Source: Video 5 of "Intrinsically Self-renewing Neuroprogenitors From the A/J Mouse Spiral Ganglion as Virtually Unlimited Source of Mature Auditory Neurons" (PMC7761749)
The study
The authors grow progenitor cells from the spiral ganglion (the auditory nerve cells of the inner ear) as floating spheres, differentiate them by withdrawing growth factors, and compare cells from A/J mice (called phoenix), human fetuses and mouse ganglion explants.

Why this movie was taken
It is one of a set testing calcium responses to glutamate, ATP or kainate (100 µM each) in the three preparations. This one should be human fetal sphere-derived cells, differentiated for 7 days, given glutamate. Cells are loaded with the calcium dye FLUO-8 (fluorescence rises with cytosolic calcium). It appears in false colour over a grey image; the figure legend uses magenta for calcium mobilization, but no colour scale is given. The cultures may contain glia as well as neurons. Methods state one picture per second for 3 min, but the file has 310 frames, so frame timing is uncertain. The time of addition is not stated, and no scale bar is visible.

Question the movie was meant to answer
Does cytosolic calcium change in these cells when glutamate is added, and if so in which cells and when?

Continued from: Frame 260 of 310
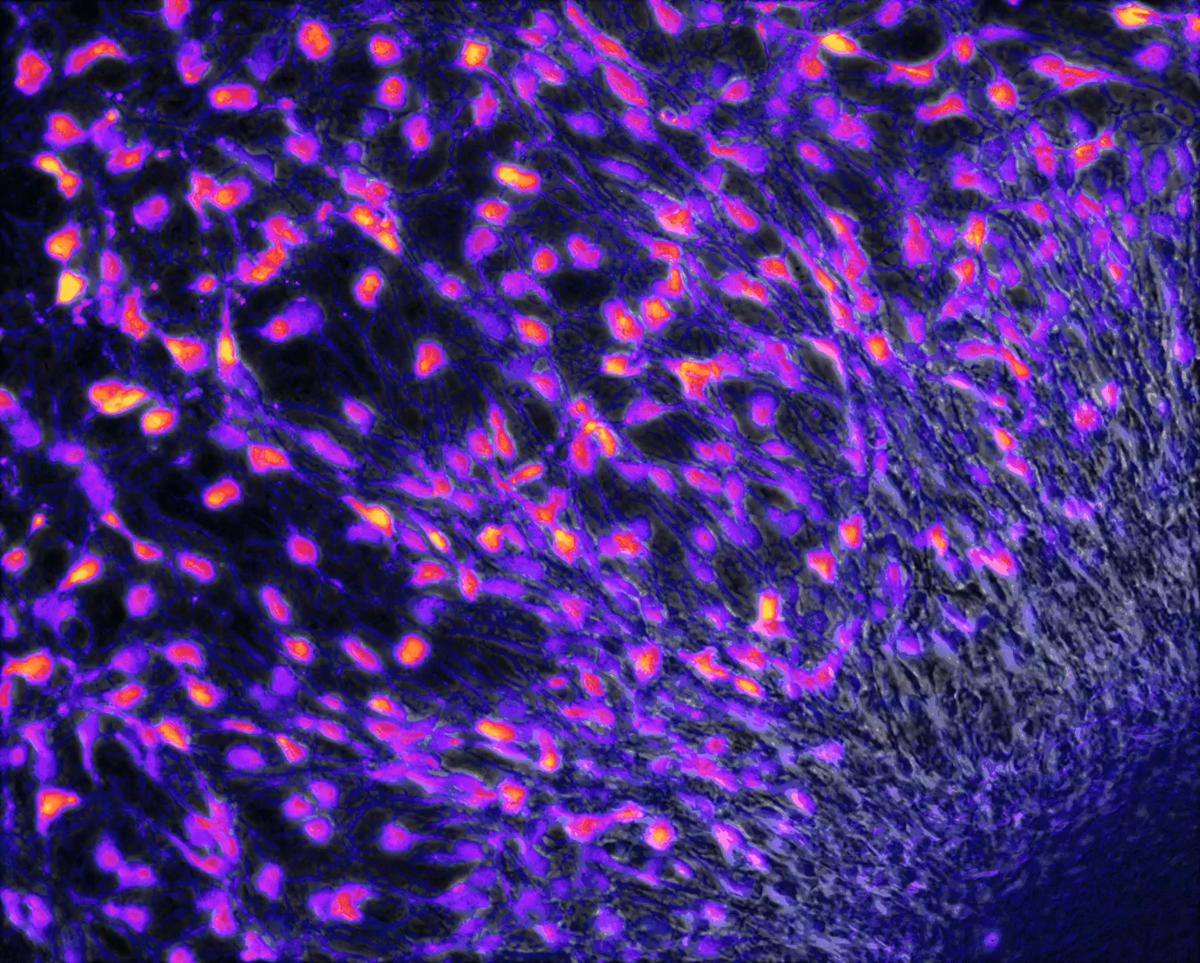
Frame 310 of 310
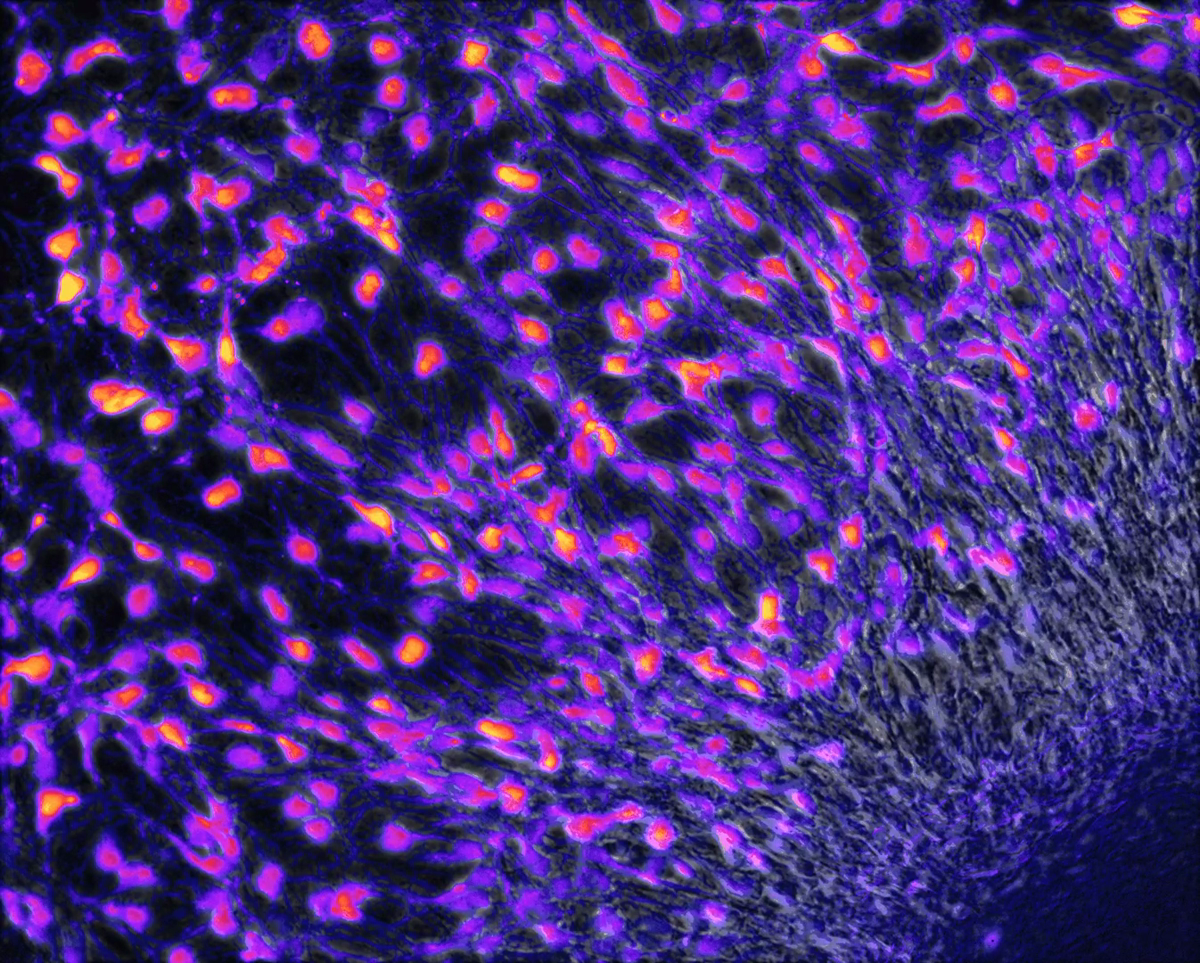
The cells finish the movie with raised calcium signal: the typical cell body is about 38% above its first-frame FLUO-8 level, and about 95% of them have gained. Over this last stretch the two zones diverge further. Most cells far out among the loose fibres still creep upward, while those at the fringe of the aggregate stay on a plateau and about a quarter of them slip back slightly. The round fringe cell that rose so strongly earlier falls clearly, losing about a third of the gain it still held at the start of this interval. Cells keep their shape and place, so there is no sign of excitotoxic swelling.

The decline in the round cell could be calcium recovery through pumps and exchangers, but dye loss from one cell would look the same. For the rest, a lasting rise suggests that entry or release continues, or that clearance is slow. Glutamate is a possible cause, not a shown one, because the addition is not marked and the rise has no baseline before it. A vehicle control would be the most direct test.

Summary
Glutamate can raise calcium by depolarizing young auditory neurons through ionotropic receptors and opening voltage-gated channels, or by releasing stores through metabotropic receptors in neurons or glia. Here most cell bodies gain FLUO-8 signal slowly from near the start. On the display scale the typical cell is about 8% above its start at frame 59, 14% at 107, 22% at 159, 30% at 215 and 38% at 310, and about 95% of cells rise. Cells at the fringe of the aggregate rise first and level off by about frame 215, while cells far out among the loose fibres keep climbing to the end. One round fringe cell peaks about two thirds above its start near frames 181 to 190, then loses about 40% of that gain. There is no synchronous jump or oscillation, and cells keep their shape and place, with no lateral drift or loss of sharpness to explain the gain. The file holds about 31 distinct pictures, one every ten frames. If they span the stated three minutes they are about six seconds apart, and if one second apart the movie lasts half a minute; which is right is unknown.

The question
Partly. The calcium signal does rise in most cell bodies, earliest near the aggregate, while the aggregate's core changes little. Whether glutamate caused it is not settled, because the addition time is unknown, no flat baseline is recorded and there is no vehicle control. The phoenix glutamate movie shows what a clear case looks like: a flat baseline, then a steep rise in nearly all cells. This also shows that the dye need not drift upward in such a recording. In the human ATP movie most cells also climb gradually from early on, but to more than three times their starting level, so the dye can report a large rise in human cells, although that culture looks different. The human glutamate change is thus real as a signal but small and gradual, and consistent with a weak or slow response.

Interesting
First, the rise starts earlier near the aggregate. In fringe cells about a third of the final gain is present at frame 59, against about a sixth far away, even among cells of similar starting strength. Glutamate may arrive from that side: the phoenix glutamate and human ATP movies also begin rising toward one side of the field. Receptors or maturity near the sphere could also differ. I am confident of the order, not of its cause. Adding a tracer dye with the glutamate, or delivering it from the opposite side, would test it.

Second, most cells stay raised while the round fringe cell partly recovers, and gains vary widely, from about 5% to 85% in the middle nine tenths of cells. Such spread argues against a simple change in lamp brightness. It could reflect receptor sets, buffering, clearance or cell type. Confidence in a calcium cause is moderate at best. Vehicle controls, calcium-free medium, receptor blockers, a ratiometric dye and later neuronal and glial staining would separate these.

Third, the fine processes gain little in absolute terms but a similar share of their starting signal, about 30%, though light scattered from nearby cell bodies may contribute. The larger change in cell bodies therefore need not mean that receptors or stores sit there; thin processes simply hold less dye. Confidence is low. High-magnification imaging with a membrane-targeted indicator and local glutamate uncaging would test it.

